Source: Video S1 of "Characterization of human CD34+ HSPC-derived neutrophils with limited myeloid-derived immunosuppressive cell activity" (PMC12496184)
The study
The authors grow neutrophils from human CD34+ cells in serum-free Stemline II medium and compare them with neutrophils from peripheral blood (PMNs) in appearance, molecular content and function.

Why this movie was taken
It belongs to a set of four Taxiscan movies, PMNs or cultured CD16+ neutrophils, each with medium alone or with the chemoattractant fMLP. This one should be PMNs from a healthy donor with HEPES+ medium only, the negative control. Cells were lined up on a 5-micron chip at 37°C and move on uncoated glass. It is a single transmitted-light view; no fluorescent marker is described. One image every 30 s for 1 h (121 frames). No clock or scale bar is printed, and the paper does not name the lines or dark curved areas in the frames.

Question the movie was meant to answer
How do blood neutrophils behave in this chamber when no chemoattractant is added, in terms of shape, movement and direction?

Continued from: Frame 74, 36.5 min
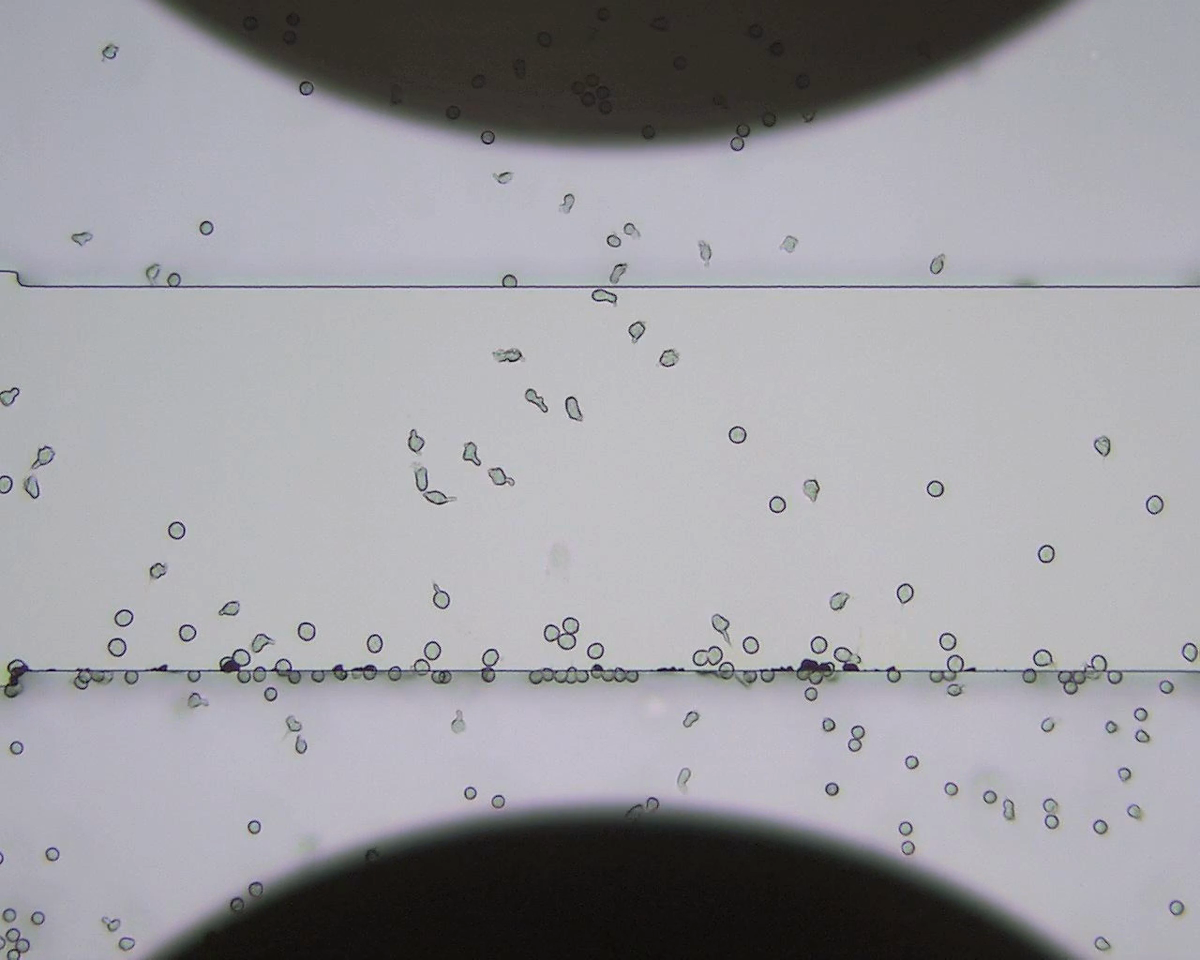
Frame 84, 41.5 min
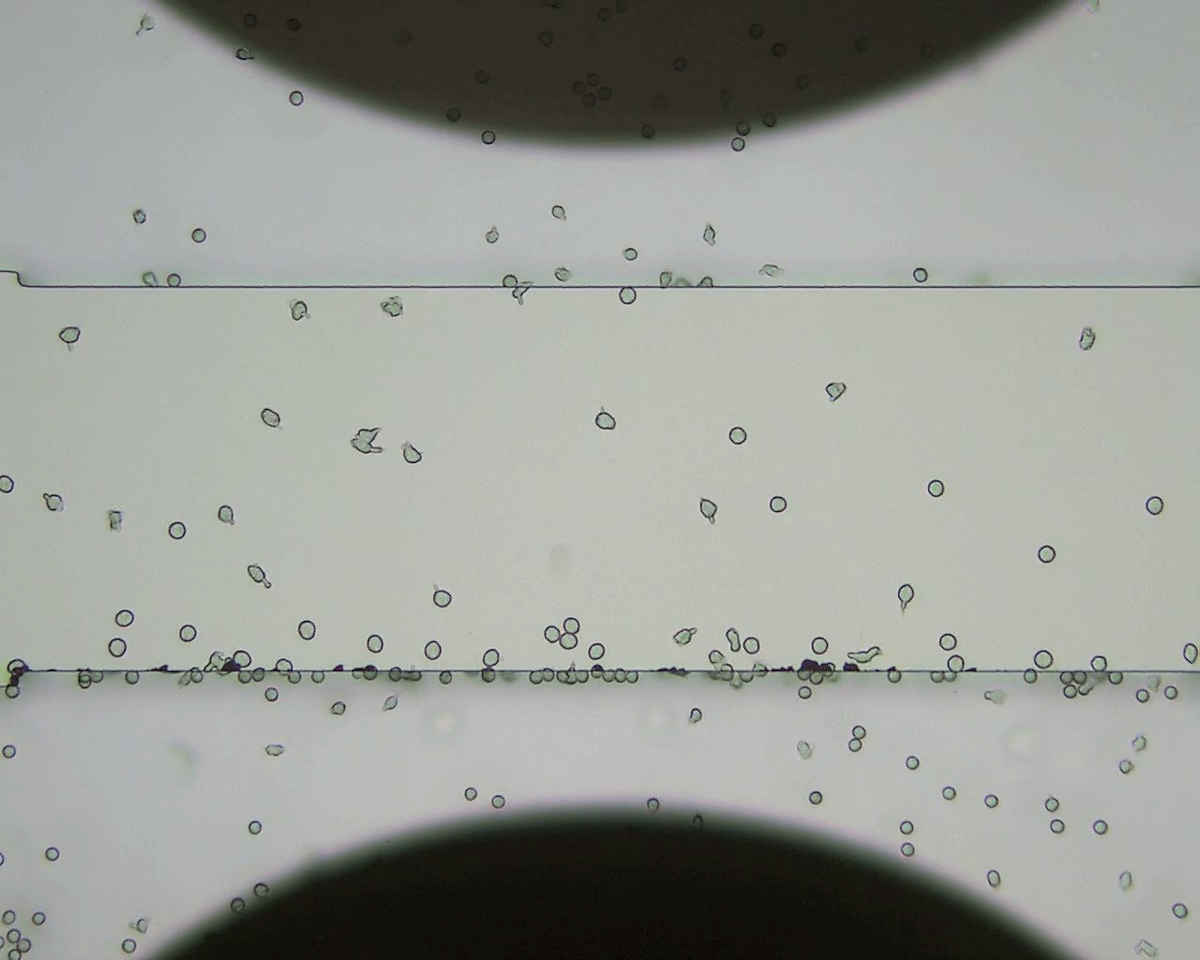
Small groups of neutrophils can hold together briefly, but they do not recruit more cells. A mid-gap pair runs sideways into a slow neighbour, forming a trio by 39 min. The contact outlasts 40.5 min, longer than most earlier meetings; by 41 min one cell has separated while the other two stay together. Two cells that began nearby crawl away inward on diverging courses, which weakens the case for a strong LTB4 relay; brief adhesion after collision is simpler.

Inward travel is prominent again. Four widely spaced crawlers gain about six or seven diameters, and two others cross the far edge. Dispersal may explain part of this, but a weak shared bias cannot be excluded. Against a strong cue, one cell retreats about six diameters and another runs about nine sideways.

Motility also pauses: two crawlers near the middle and the far edge stall and round up. The crawler already stalled near the loading edge loses its thin process without moving, while another cell there grows a tail without leaving.

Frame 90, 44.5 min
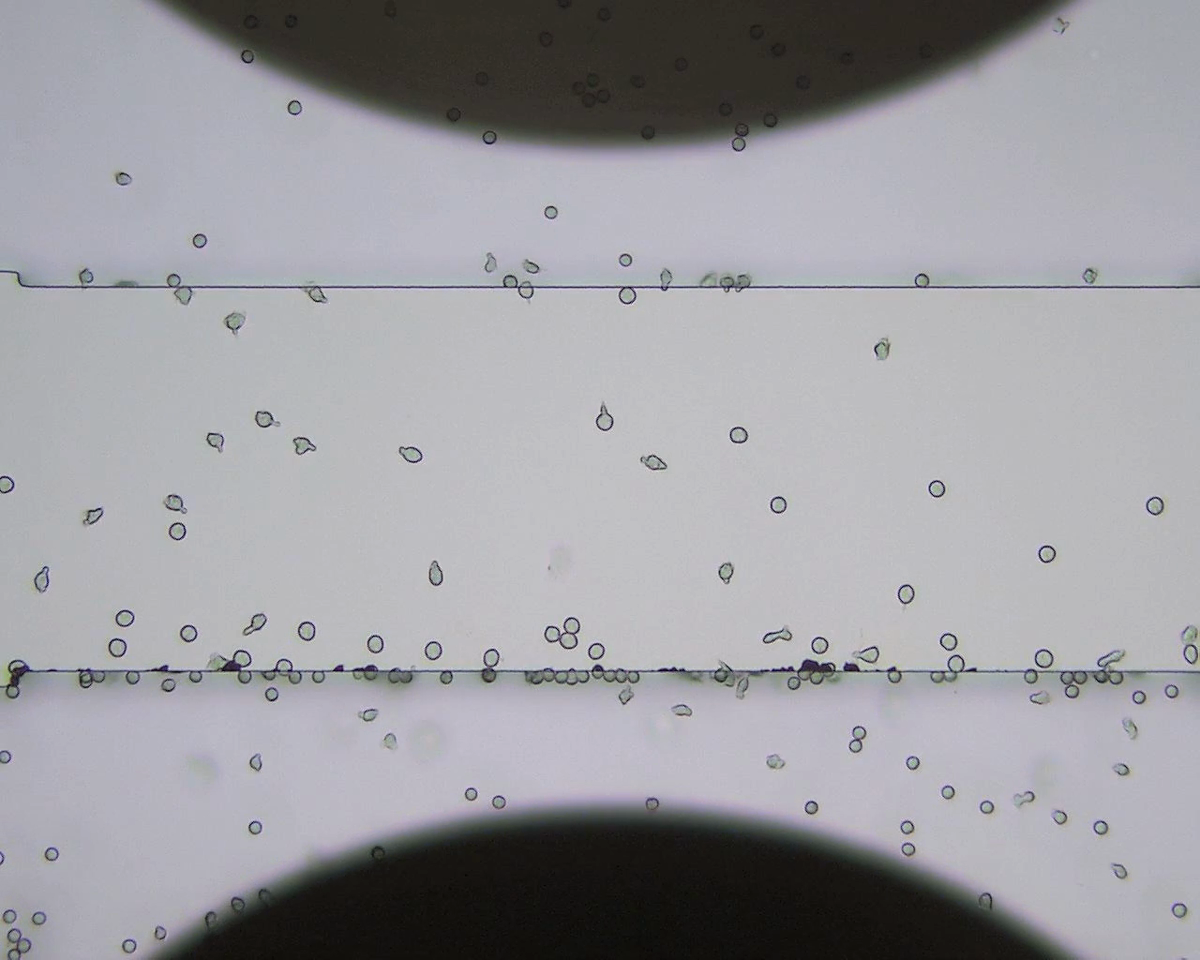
Contacts among the neutrophils keep dissolving, so adhesion after a collision is temporary. The last touching pair of the mid-gap trio stays joined until about 43 min, then separates; the third cell hardly moves and no newcomer joins. Another crawler meets a stationary round cell at 44 min and is already sliding past 30 s later. Lasting LTB4-driven clustering therefore looks less likely.

Headings remain mixed. Two widely separated crawlers cross the far edge and several others gain about four to six diameters inward, but one retreats four or five. Two more run sideways just inside the far edge, in the same direction, which could be contact guidance by the edge.

Near the loading edge, one round cell elongates and shifts slightly, so the resting pool still recruits. Farther in, the neutrophil that has already crawled, paused, restarted and stalled starts a third bout: after about 13 minutes still, it tapers at 43.5 min and creeps inward. Conversely, a tailed cell rounds up in place. The stalled mid-gap cell extends a thin process without travelling, perhaps a protrusion lacking traction. Loss and renewal of polarity thus continue after 40 min, in single cells as well as across the population, still fitting weak guidance.

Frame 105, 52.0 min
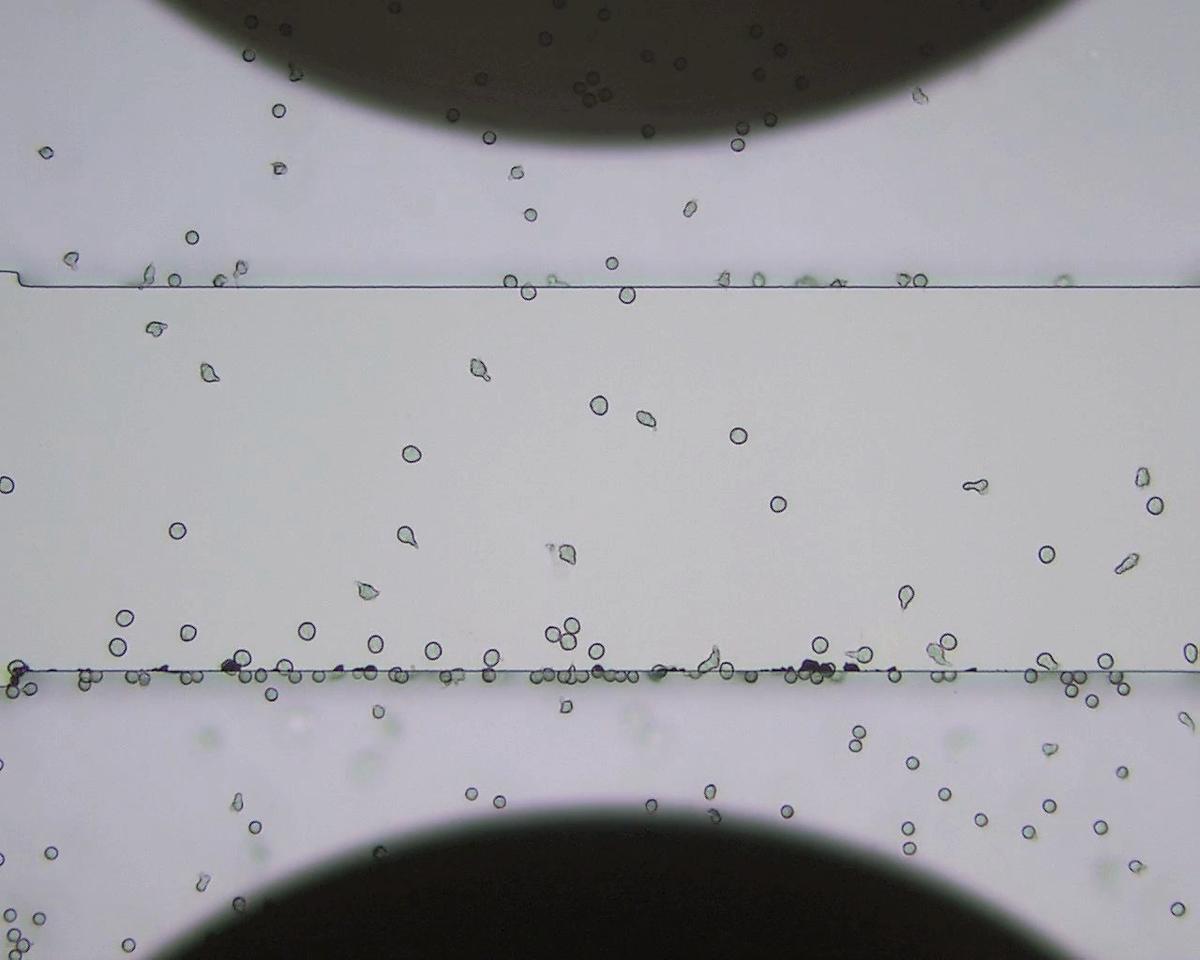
Neutrophils are turning, stopping and restarting individually, which again fits weak or no external guidance. One crawler near the loading edge goes inward until about 49 min, then curves through a broad arc back toward that edge. Gradual reorientation of a lasting front probably explains this better than loss of polarity; in other work, polarised neutrophils often steer their front through a U-turn rather than repolarise (PMC8595366). Others run inward about seven to twelve diameters, and several cross the far edge. Two that travel together separate there, one apparently exiting while the other turns sideways.

The stalled mid-gap cell loses its thin process, elongates briefly, then rounds up. A crawler passes close by at 47 min without stopping. Conversely, a round cell deep in the gap gains a point at 49.5 min and crawls slowly sideways. This is no newcomer to motility: it was a crawler that stopped at about 14.5 min, twitched until about 20 min and then sat round for nearly half an hour. Long arrest is therefore reversible.

Another neutrophil enters from the open compartment and reaches the faint stationary body, which now looks disrupted. Engulfment of remnants is possible, but simple overlap or displacement cannot be excluded.

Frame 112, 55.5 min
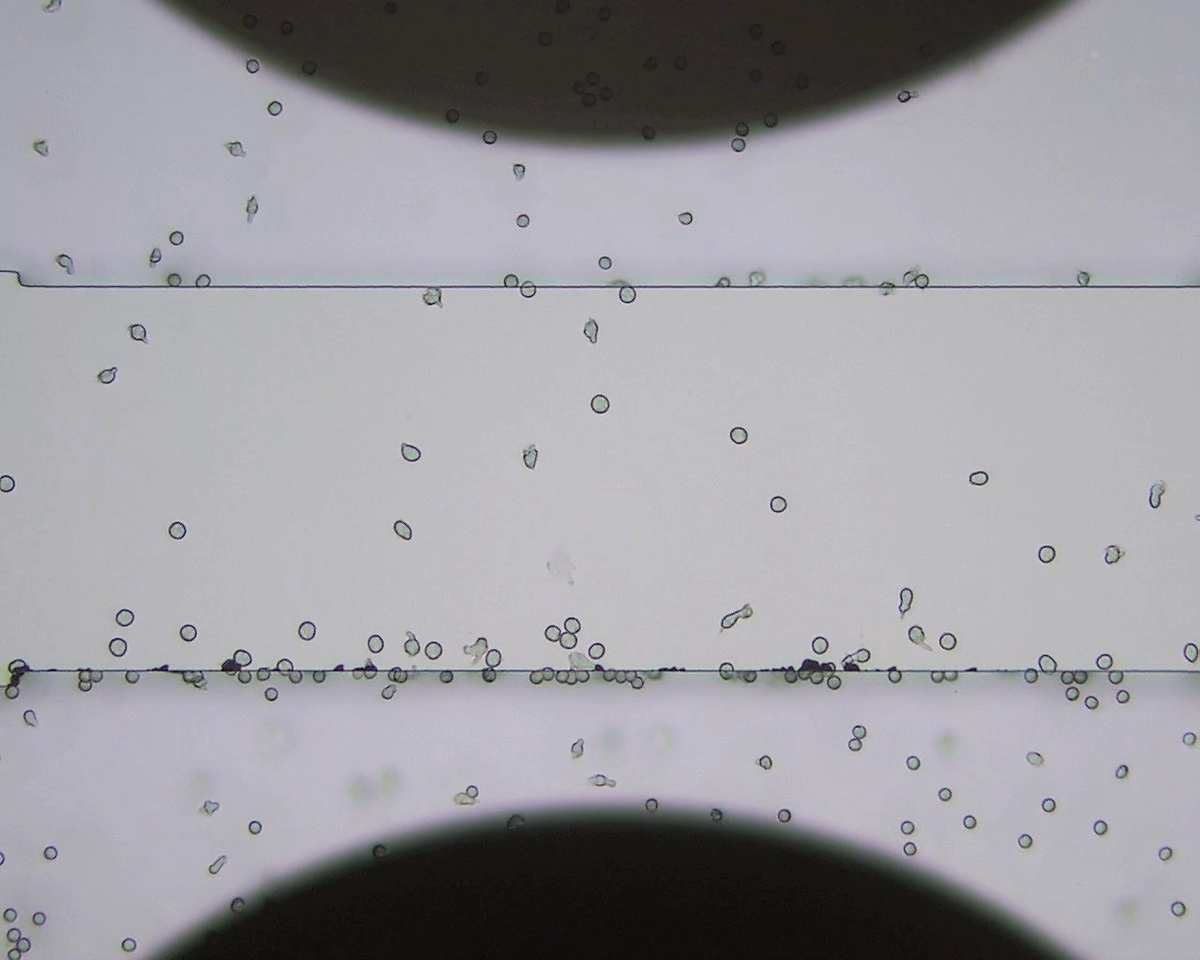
Neutrophils are meeting others without settling into groups, so contact changes their behaviour only briefly. On one side of the gap, a crawler touches a stationary round cell at about 53 min and a second comes within a diameter of it. Both move away, one soon leaving the field. The round cell keeps its shape during the contact and polarises only at 54.5–55 min, then moves inward. A delayed effect of contact is possible, but this cell had already elongated and rounded again at about 24 min, so spontaneous activation is at least as likely. By contrast, another crawler slips past a mid-gap round cell and continues inward, leaving it in place.

The crawler at the faint body moves about six diameters inward while a diffuse patch remains behind, so my suggestion of engulfment weakens; partial uptake cannot be excluded.

Headings still conflict. Two neighbours just inside the far edge cross paths, one going obliquely inward and the other back, while the crawler that had turned back ends among round cells near the loading edge. Meanwhile, new irregular cells emerge there, so recruitment continues. Elsewhere, two tailed cells become oval almost in place, probably pausing. All this still fits weak or no guidance.

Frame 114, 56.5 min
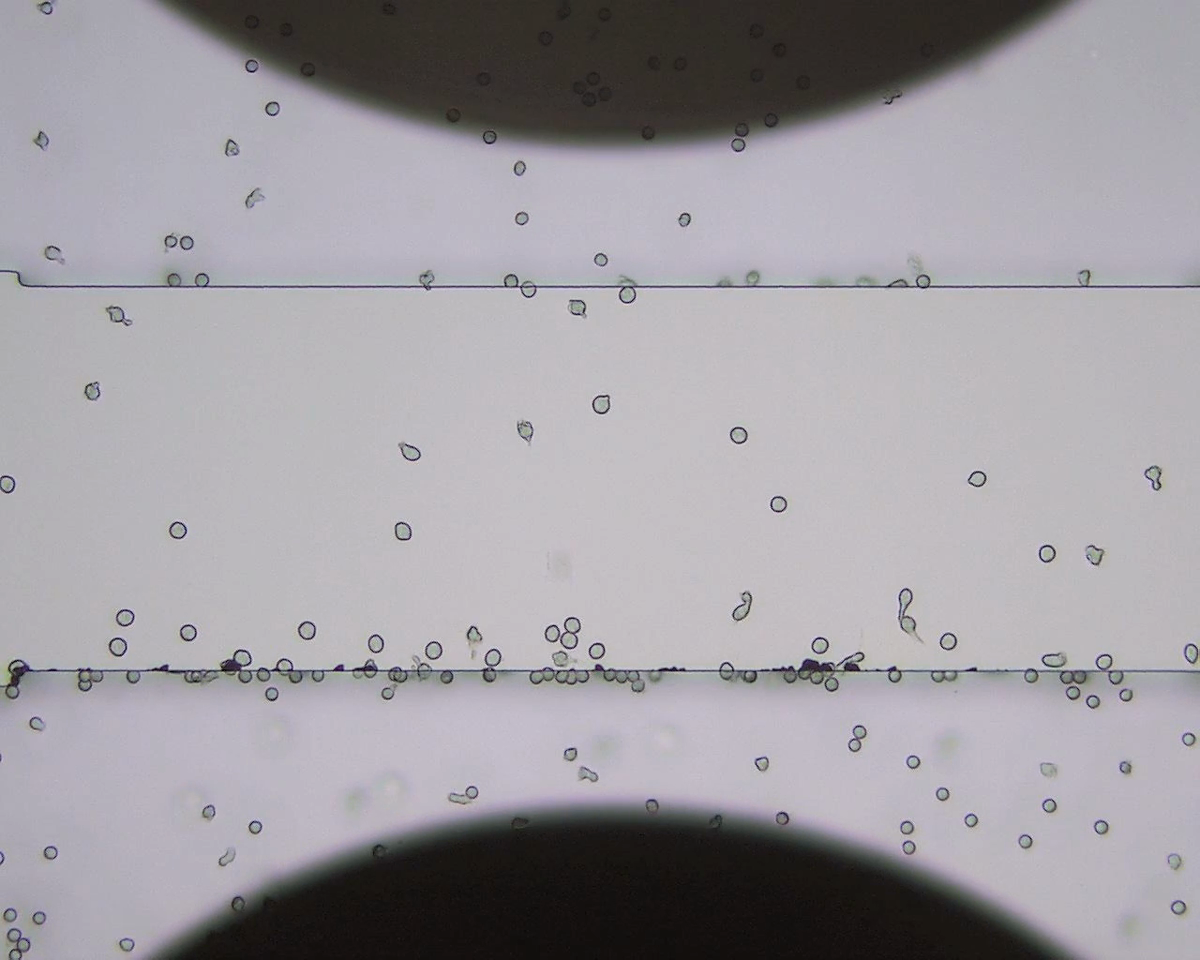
Paused neutrophils are testing polarity without recovering migration. Of the two stalled mid-gap ovals, one ends with a small point, while the other, a cell that has crawled in three separate bouts, forms a point by 56 min and loses it 30 s later; both stay almost in place. Weak front signals that fail to stabilise probably explain this, though poor traction could too. At the loading edge, a round cell elongates with only a slight shift.

Active crawlers still disagree on heading. The two that crossed paths near the far edge keep diverging, one obliquely inward and one back. Several others gain about one or two diameters inward with tails behind, one crosses the far edge, another moves sideways, and one returns to the loading edge.

A crawler coming from that edge runs into the tail of a neutrophil that has long stayed in place, so the two touch end to end; this is a collision, since the cell ahead is not travelling. Beyond the far edge, a crawler reaches a round cell and becomes rounder itself; the round cell shifts slightly, perhaps pushed because it adheres weakly. Guidance still looks weak.

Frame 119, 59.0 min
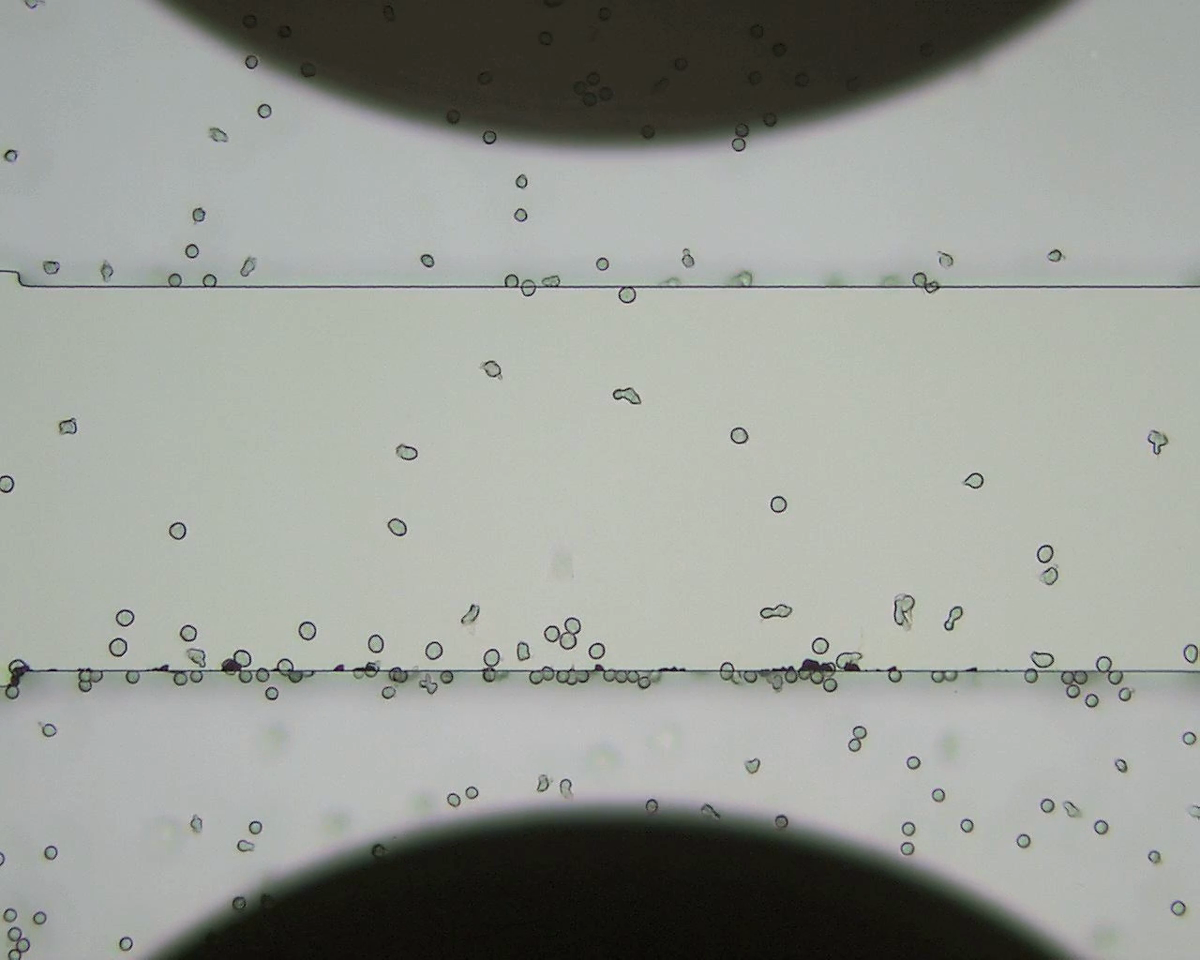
The neutrophils are still polarising, steering and pausing individually near the hour, so the motile program is not exhausted. A round cell near the loading edge elongates and creeps inward. In the far half of the gap, the neutrophil that stalled at about 40 min and had been round since about 49.5 min elongates again and crawls slowly sideways, another restart after a long pause. Each probably builds its own actin-rich front without a strong shared cue.

Headings stay mixed: two crawlers cross the far edge, and another gains about four diameters obliquely inward with its tail trailing. Meanwhile one keeps retreating, and an inward-pointing cell turns sideways.

Contact again has differing outcomes. One crawler reaches a round cell by 58 min and has slipped around it toward the loading edge by 59 min, leaving it round. In the end-to-end pair, the crawler slides up along the stationary tailed cell until the two lie side by side. It is still moving while in contact, so this looks like a slow passage with weak adhesion rather than arrest, and no other cell joins.

One stalled mid-gap oval again extends and loses a point in place. Beyond the far edge, a cell returns to the lip mostly in one abrupt step, perhaps by drift.

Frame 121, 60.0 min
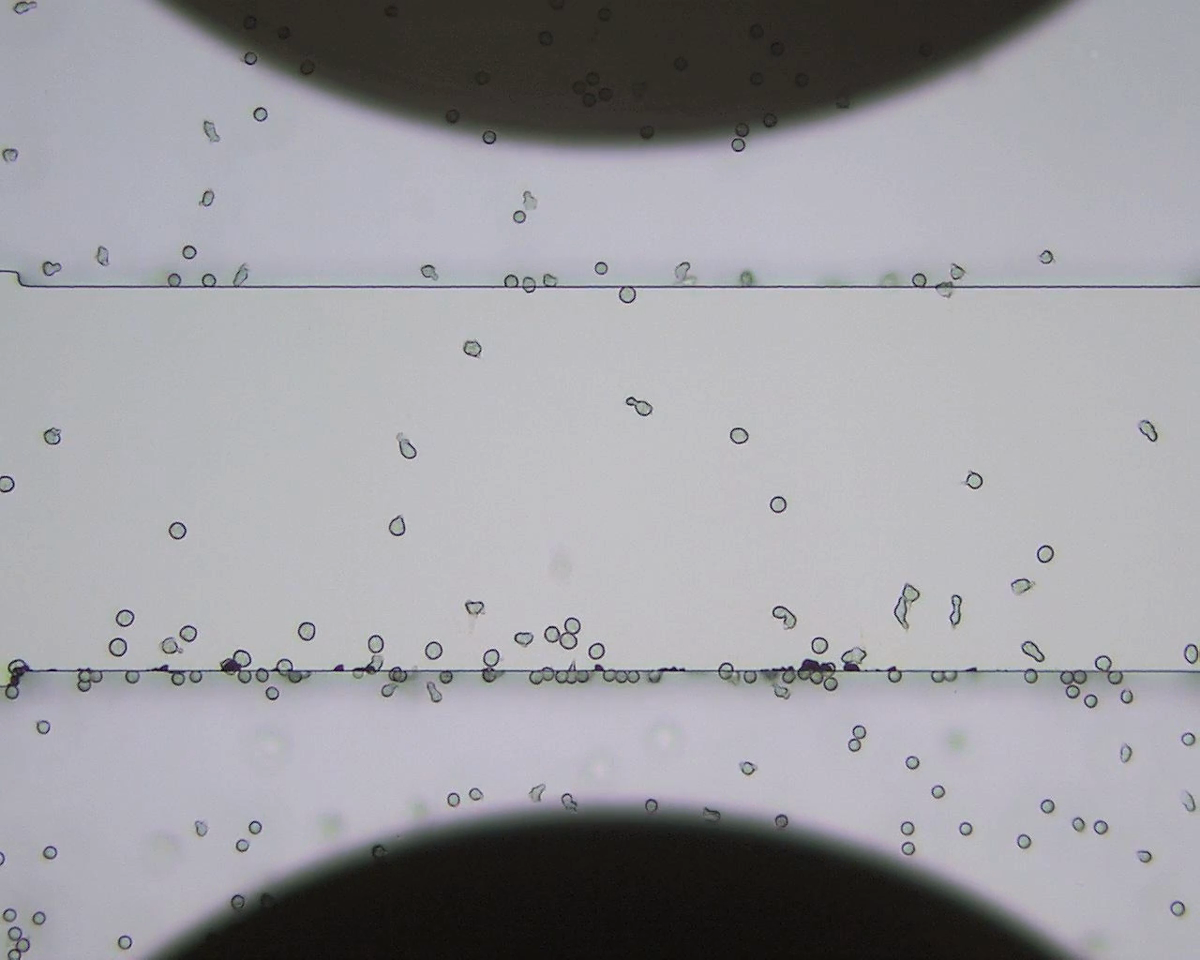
At the end of the hour, the neutrophils are still polarising, stopping and choosing separate headings, so without an intended attractant they stay motile but unsteered. Both stalled mid-gap ovals polarise almost in place: one gains a narrow process, the other a point. Their front-rear machinery is still responsive, but this is not yet migration. Beyond the far edge, a round cell becomes irregular and shifts toward a round neighbour within 30 s.

One crawler gains about two diameters obliquely inward, while others retreat or run sideways. Near the loading edge, a crawler touches a round cell at 59.5 min and has left it by 60 min; another leaves a round cell farther in. In the joined pair, the crawler has slid along its stationary partner to the opposite end, still touching.

Overall, the movie supports spontaneous polarity and intermittent crawling, with net inward travel mainly from dispersal: mid-gap crawlers heading sideways next turned inward about as often as back (54 of 93 tracked turns, no average bias). In the companion movie, most likely the same cell type with fMLP, 19 of 20 such turns went inward. A very weak or local cue remains possible.

